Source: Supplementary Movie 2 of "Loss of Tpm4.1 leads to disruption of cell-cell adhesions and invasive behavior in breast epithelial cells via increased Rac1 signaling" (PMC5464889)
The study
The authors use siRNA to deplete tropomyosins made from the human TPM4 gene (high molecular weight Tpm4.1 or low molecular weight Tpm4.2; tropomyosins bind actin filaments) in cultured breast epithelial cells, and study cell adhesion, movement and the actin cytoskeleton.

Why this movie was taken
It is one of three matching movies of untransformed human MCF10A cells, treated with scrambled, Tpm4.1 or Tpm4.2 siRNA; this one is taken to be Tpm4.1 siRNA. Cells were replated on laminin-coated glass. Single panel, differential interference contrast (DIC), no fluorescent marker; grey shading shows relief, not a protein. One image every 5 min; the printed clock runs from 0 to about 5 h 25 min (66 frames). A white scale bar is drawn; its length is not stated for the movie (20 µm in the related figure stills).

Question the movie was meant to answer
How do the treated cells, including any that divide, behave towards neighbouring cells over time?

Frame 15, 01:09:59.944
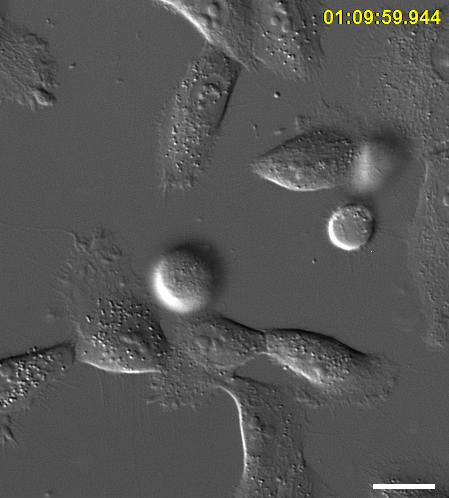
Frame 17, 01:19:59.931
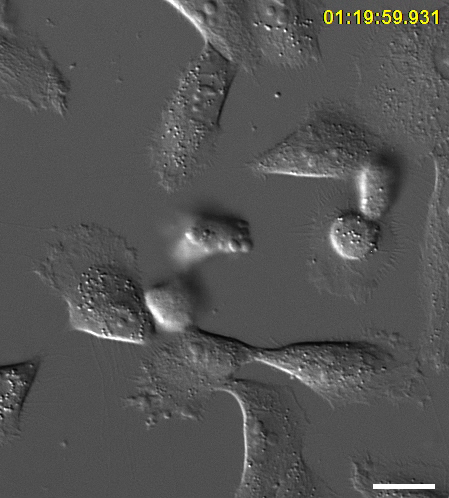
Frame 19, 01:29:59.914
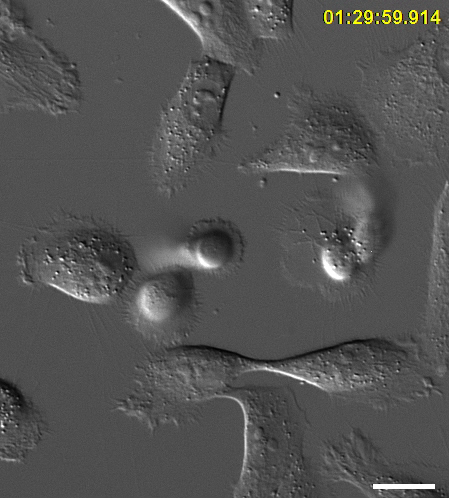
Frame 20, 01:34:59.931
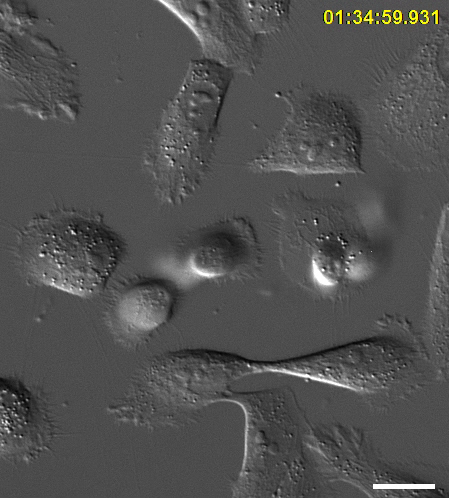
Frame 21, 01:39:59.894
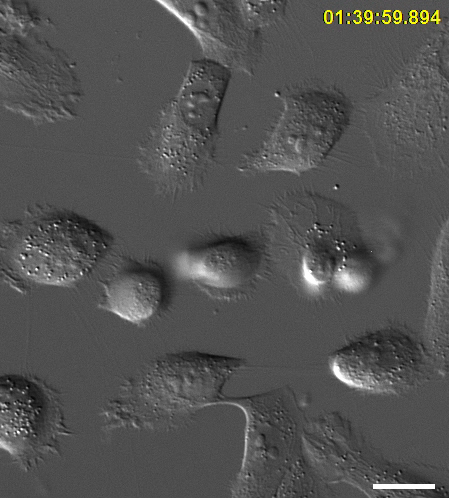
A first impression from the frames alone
Both sister pairs crawl apart on long-lived, load-bearing links. In both divisions the spread, migrating sisters are joined by a thin, straight strand or cord that persists about 90-100 min (middle cell) and about 150 min (first division) after furrowing. The first cord spans tensed concave edges, and when it detaches at 3:35-3:40 her edge relaxes and fans out. Published work summarised in the notes links pulling and low density to late abscission in HeLa cells. My inference is that these are uncut cytokinetic bridges that also constrain daughter shape and polarity. A concentrated junction or stretched membrane tether is possible, especially since the first pair shared a broad border at 2:20.

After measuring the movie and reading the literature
Separating sister cells keep an ordinary division bridge
After two divisions in one movie the daughter cells crawl apart while joined by a thin link; in one pair it looks like the normal last bridge of cell division, in the other this is uncertain, and similar cords form between cells not seen to be sisters.

What could not be tested comes first: there is no midbody or junction marker, no laser cut, and no control division in open space. The two links therefore cannot be proved to be cytokinetic bridges, nor tied to Tpm4.1.

Two cells divide in view, and in 2 of 2 the sisters crawl apart on a thin link. The movie is the one in the paper's Figure 3B, so the treatment is confirmed.

The middle cell gives the clearer case. It furrows at 75 min, and for 40 min its daughters sit above the focal plane. From 120 min a strand about 10 um long is in focus. It stretches to about 23 um by 165 min, then only a faint 34 um thread remains at 170 min. A single nodule rides on the strand and ends at the right-hand daughter. In frames 28-33 it stands out by 0.87-1.33 of the cord's own contrast, against at most 0.54 on three comparison cords. That is what a midbody and its one-sided inheritance look like, but the identity is inferred. A simpler contrast ratio did not tell the cords apart.

The other pair is uncertain. The sisters first overlap, then share a broad border. A hole opens in it at 140-150 min and one of the two arms survives as a cord. The cord is seen for about 65-70 min and lets go about 150 min after the furrow. Its swelling (0.29-0.69) overlaps the comparison cords, so it may be a bridge or leftover contact.

Cords are not special to sisters. The same daughter later draws one from an unrelated cell, and in the Tpm4.2 movie a cord lasts about 90 min between cells not seen to divide from each other.

Load-bearing and shape control remain untested. The one edge that fans out was already near-straight before release; its bow falls from +2.6 to about -4 px over frames 41-46, but frames 38-40 read the wrong way. The cord was also shortening and the edge tip was leaving another neighbour.

The times are ordinary: low-density HeLa average 120 +/- 53 min, and the membrane parts well after the microtubules. Migrating daughters pulling on their bridge is established. The useful caution, limited to these two divisions, is that part of what Figure 3B presents as lost adhesion may be sisters in open space finishing cytokinesis.

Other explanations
1) Leftover contact or membrane tether, not a bridge. FOR: pair A's cord forms as a hole opens in a broad border; the same daughter later draws a fainter cord from a non-sister contact in frames 55-58, with similar concave edges; a cord up to 18 um lasts about 90 min in the Tpm4.2 movie between cells not seen to divide from each other, earlier history unknown. AGAINST: B's nodule. About 15-20% for B, 50% for A.
2) Retraction fibre on the glass: fits B's faint thread after frame 34, not the thick strand before. Under 5% for the strand.
3) Tpm4.1 loss delays abscission: 2 events, ordinary times, no resolvable control bridge. About 5%.
4) Cord release makes the edge fan out: 1 event; the cord already shortens from frame 40, the edge is near-straight before release, readings at frames 38-40 go the wrong way, and the lower tip also leaves another neighbour. About 30%.
5) Artefact or splice: excluded.

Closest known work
Nearest: PMC9730121 (opened), a review. Daughters pull on the intercellular bridge as they migrate apart; bridges bear nN tension; faster separation and low density go with later abscission in HeLa. Same: stretched, straight bridge between crawling sisters. Differs: pair B lets go at its longest extension, with no sister return first (1 event).
PMC4475061 (opened): HeLa 120 +/- 53 min at low density, 73 +/- 19 min at high density; tubulin readout.
PMC10908825 (opened): HeLa microtubule cut on average 90 min after furrow ingression, membrane cut much later by phase contrast.
PMC5823655 (opened): traction ruptures bridges in fibroblasts re-adhering after suspension; normal adherent cells 2-3 h.
PMC5464889 (source, opened).
Searches on tropomyosin and abscission or cytokinesis (titles and abstracts only) gave no Tpm4.1 bridge paper. Left as new: only that such links are visible, uncommented, in 2 divisions of Tpm4.1-depleted MCF10A cells.

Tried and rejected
Peak/median contrast as a nodule test: does not separate sister from other cords; replaced by two-sided prominence. That test misses B's nodule in frame 34, where it has reached the cell end. Control lifetimes: bridges hidden in colonies. Edge concavity as evidence of a bridge: a non-sister contact gives similar edges. Edge bow as evidence of release: noisy, frames 38-40 contrary. Recoil: sampling too slow. Age since furrow as an observed lifetime: neither link is in focus for the first 45-80 min.

